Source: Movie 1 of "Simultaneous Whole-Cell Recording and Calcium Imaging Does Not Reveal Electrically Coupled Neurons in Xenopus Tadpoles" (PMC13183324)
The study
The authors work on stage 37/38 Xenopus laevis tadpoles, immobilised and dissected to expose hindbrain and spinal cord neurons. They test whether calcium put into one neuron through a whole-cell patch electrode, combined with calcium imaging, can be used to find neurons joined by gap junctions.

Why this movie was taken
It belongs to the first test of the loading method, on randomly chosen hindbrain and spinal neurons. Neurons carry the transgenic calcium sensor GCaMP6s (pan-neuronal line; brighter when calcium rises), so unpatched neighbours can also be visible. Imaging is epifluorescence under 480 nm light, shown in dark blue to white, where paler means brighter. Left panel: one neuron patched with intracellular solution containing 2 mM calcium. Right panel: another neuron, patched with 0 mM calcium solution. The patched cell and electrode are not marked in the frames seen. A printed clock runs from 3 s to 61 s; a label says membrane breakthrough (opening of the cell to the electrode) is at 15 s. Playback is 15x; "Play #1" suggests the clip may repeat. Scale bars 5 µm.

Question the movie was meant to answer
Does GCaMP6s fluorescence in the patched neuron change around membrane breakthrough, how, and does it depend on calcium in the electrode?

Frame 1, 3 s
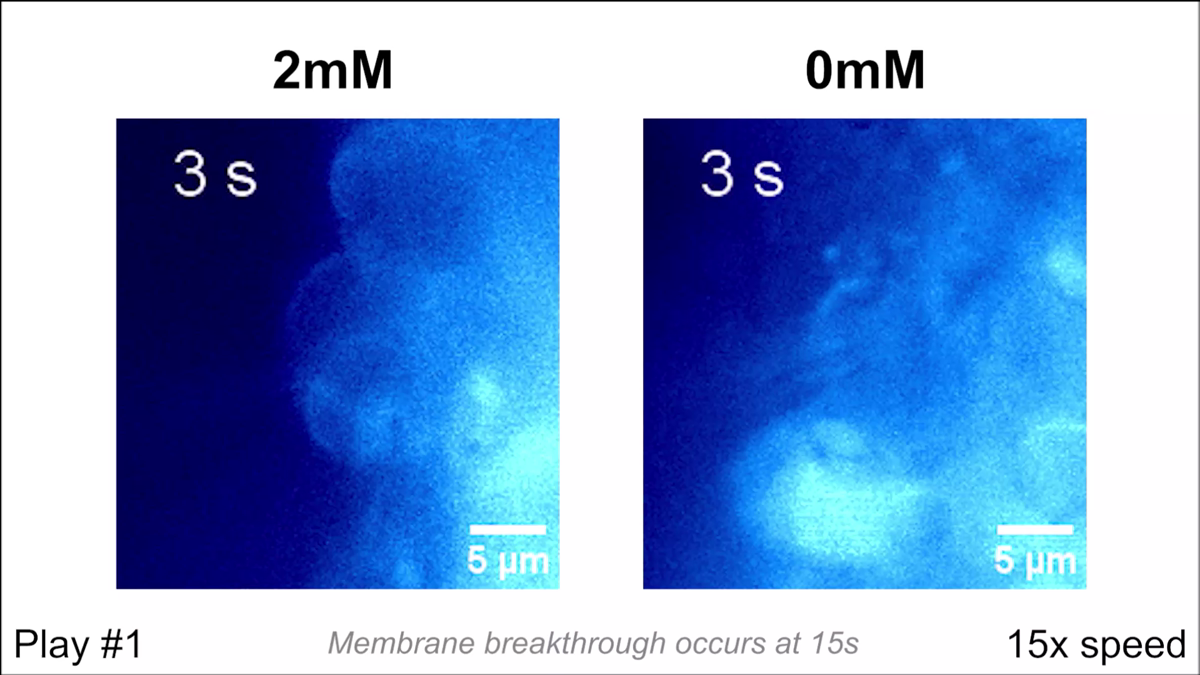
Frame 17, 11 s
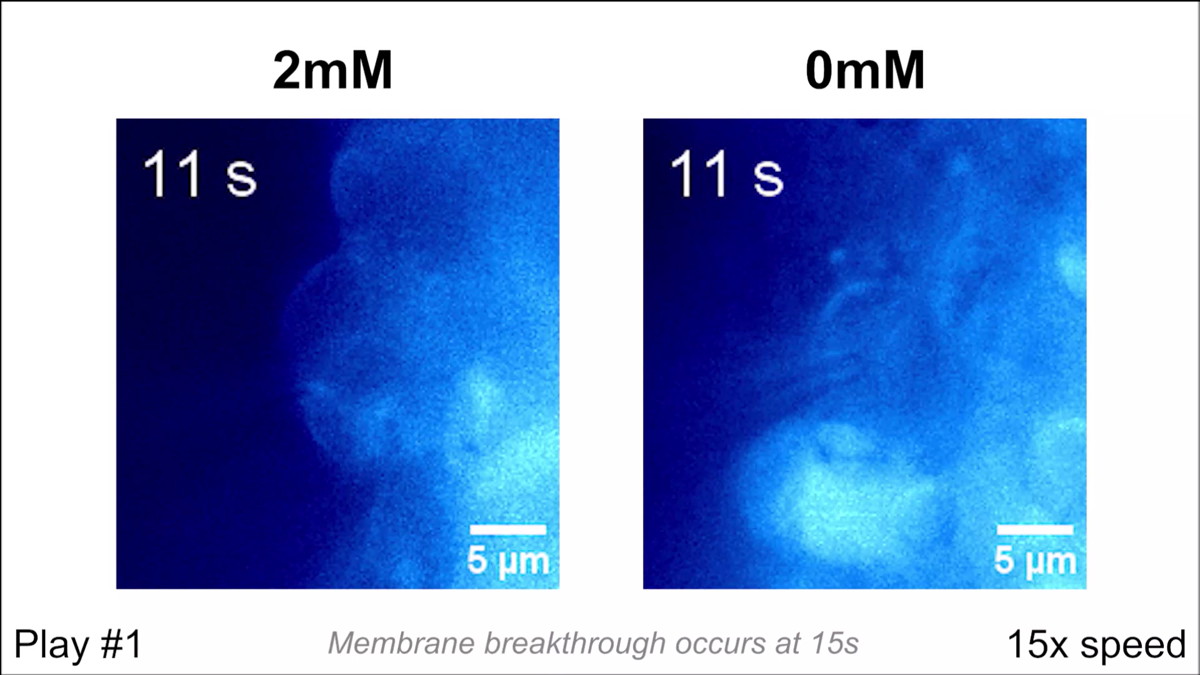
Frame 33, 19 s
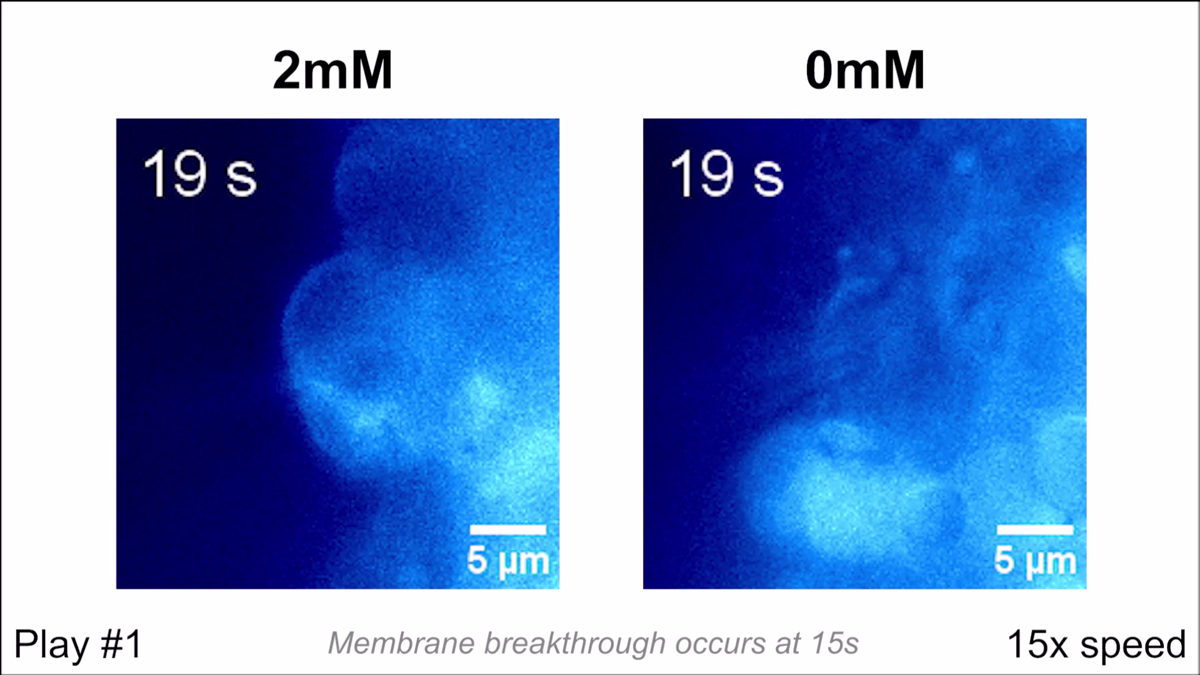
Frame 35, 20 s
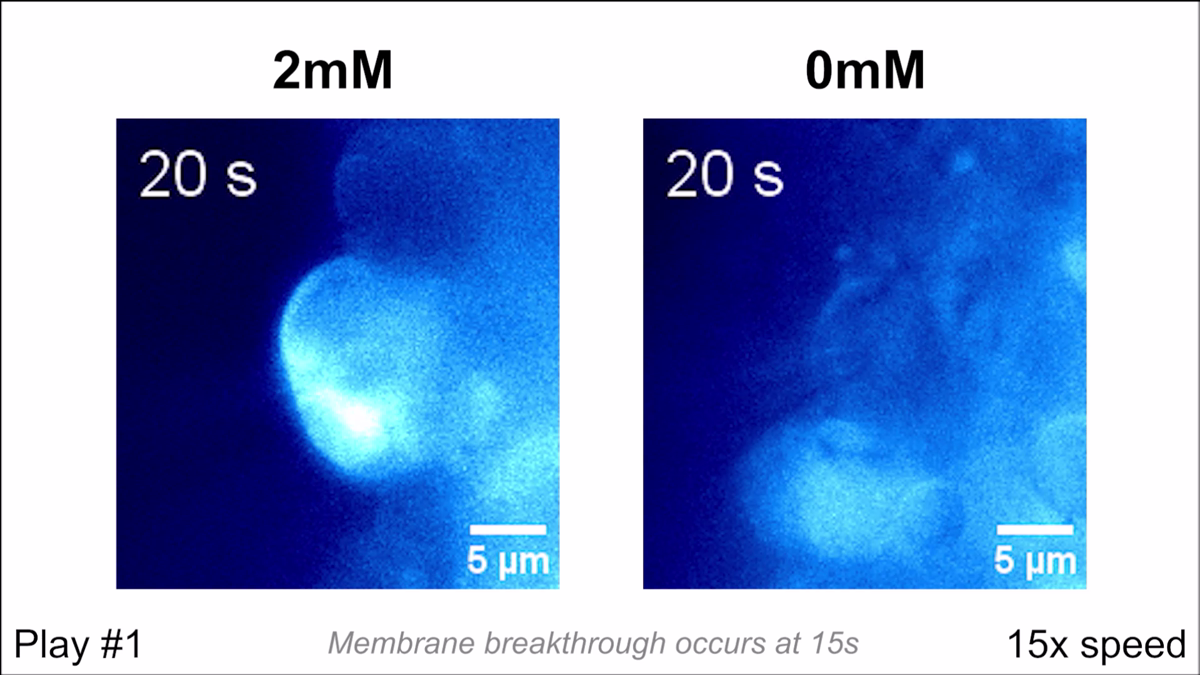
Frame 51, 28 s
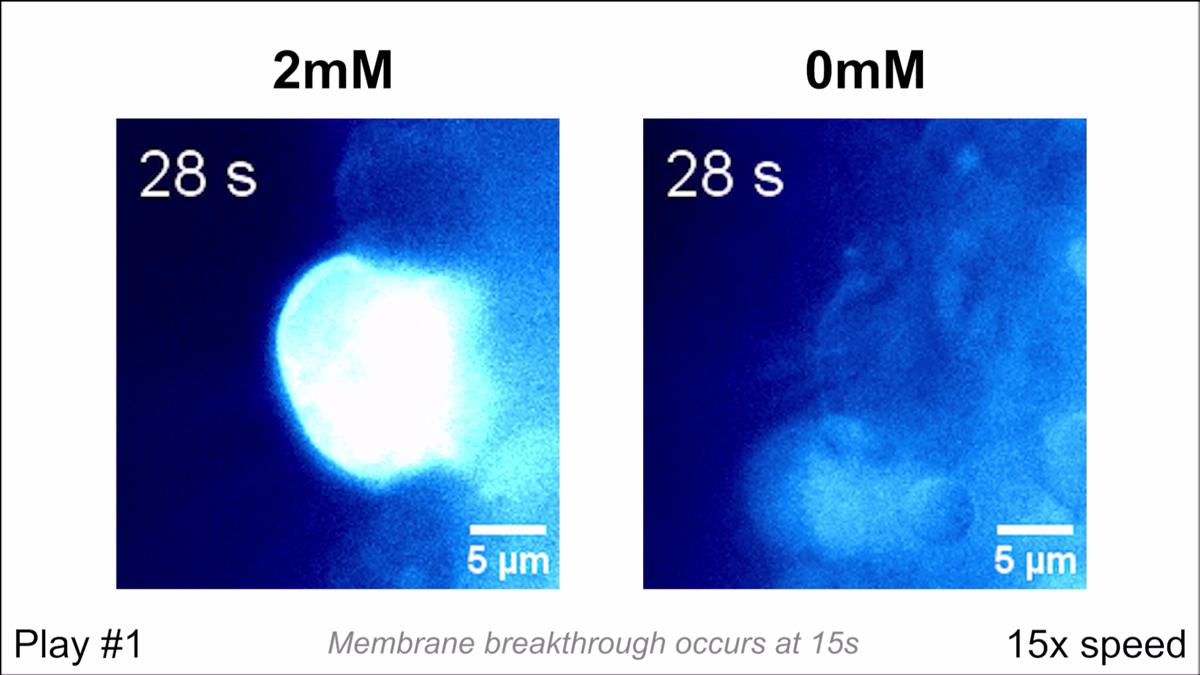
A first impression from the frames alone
Calcium load arrives in two steps: a small, partly reversed rise, then a far larger surge about 4 s later. Seen: GCaMP6s brightens at 16-17 s, falls back by 19 s, then jumps at 20 s and fills the soma by about 22 s. Known: simple diffusion from a stably open pipette should give one continuous rise, slowed by buffers. Inference: either access was brief, closed and reopened, or the cell's pumps and buffers first held the load and a threshold process (calcium-induced ER release, voltage-gated entry, bath leak) then took over. A cell-driven threshold would mean the loading method partly reports the cell's own calcium amplification, not just electrode calcium.

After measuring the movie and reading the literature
Calcium entered one patched neuron in two steps
In the one tadpole neuron filmed with a calcium-filled electrode, calcium rose a little, fell for two seconds and then rose far more, with both rises earliest on the electrode side; whether the opening changed or the cell added its own calcium was not tested.

The decisive tests - access resistance, voltage and zap times for this recording, calcium-free bath, single blockers - cannot be run from the movie and are not published. The cause of the two steps is therefore untested, and everything below rests on one neuron.

What is seen is firm. In 1 of 1 cell filmed with 2 mM calcium, fluorescence is flat to 15 s, reaches about 39% at 17 s, falls to 29% at 19 s, then jumps to 101% at 20 s and peaks near 230%. The fall is far beyond noise, and unsaturated pixels show it too. Nothing moves or refocuses and the bath background does not flicker. The 0 mM cell, 0 of 1, shows no comparable rise. Images come once a second, so each step is caught by only a few.

Where calcium appears first is informative. The first rise begins about 2 micrometres inside the notch where the pipette seems to touch. Along the free edge of the cell, the 20 s surge is also earliest beside that notch and later at top and bottom, whatever display gamma is assumed. This favours entry at the electrode or its seal, and so a hole that opened in two stages. Several measurements count against a clean version of that story. The greatest gains at 20 s lie inside the cell and up the left edge, not at the notch; one of four pixel subsets places the earliest point there; and the tissue-facing side could not be used. Store release beginning near the electrode remains possible.

The first step has a complication. Tissue some micrometres away brightened at 16 s, but hardly at 20 s when the soma step was four times larger, so this was not glare. Zap-evoked or network activity may have added to the first rise. A repeat zap at 20 s is not supported by any tissue blip.

The paper does not show or mention the two steps. Its averages are smooth, its one single-cell trace rises in one sweep, and its rate measure runs from breakthrough to peak. It reports resealing, but over tens of seconds. Four blockers together lower the peak, without identifying a source.

The nearest opened paper describes a small then larger calcium peak after electric pulses in excitable HEK cells, from entry and not stores. What remains new is one example at patch break-in, probably an ordinary event of patching. It cautions that labelled breakthrough need not be the start of full loading.

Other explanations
1. Cell-driven threshold (store release or the cell's own channels) makes the surge: about 0.2. For: lag then a much larger rise; greatest 20 s gains away from the notch; TTX, Cd, SEA 0400 and thapsigargin together lower the mean peak from 148.6 (n = 9) to 69.2% (n = 8), but as a mixture. Against: near-to-far order along the rim, which does not exclude release starting where the load is highest.
2. First rise mainly zap-evoked spiking or network activity, true loading only at 20 s: about 0.2. For: tissue blip at 16 s; size and decay in the range of a swim transient (73%, half-time 2.7 s); small bump at breakthrough in the 0 mM mean. Against: a focal start near the pipette, and the 17 s gain came without a new tissue rise. It may add to the preferred explanation.
3. Steep indicator response exaggerates the ratio of the steps: likely in part, but cannot make the 17-19 s fall.
4. Focus, lamp, splice or saturation: under 0.03.
Electrode calcium and bath calcium leaking at the seal cannot be told apart.

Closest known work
Nearest opened: PMC13710161. After electric pulses, excitable S-HEK cells show a first calcium peak and a second, much higher one; it needed bath calcium, survived thapsigargin and went with action potentials. Same: small then larger rise after electrical permeabilisation. Differs: cultured monolayer, field pulses, no calcium electrode, no entry map. What is left as new: one example of a two-step rise at patch break-in in a neuron, with its earliest side.
PMC13183324 (source, opened): same loading and resealing; single averaged rise.
PMC9313431 (passages opened): delayed calcium deregulation under glutamate; no membrane hole. This cell instead declines from 27 s.
PMC5638809 (abstract only): pulses can release ER calcium.
Ten searches showed no two-step rise at patch break-in.

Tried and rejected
Focus, drift, lamp and saturation as causes. Registration of the soma and lower-right field fails once the cell is bright, so only the upper neighbour is used. Soma glare as the source of the 16 s tissue rise. The tissue-wide event at 35 s without a matching soma step shows the measure can detect network activity, though the soma is partly saturated then. My first comparison of near rim with far right was dropped because that side abuts tissue and its first-rise values disagreed; the free-rim test with glow removed and three gammas replaces it. Display gamma as the cause of the near-far order: rejected. Later slow neighbour brightening falls with distance, as glare does.

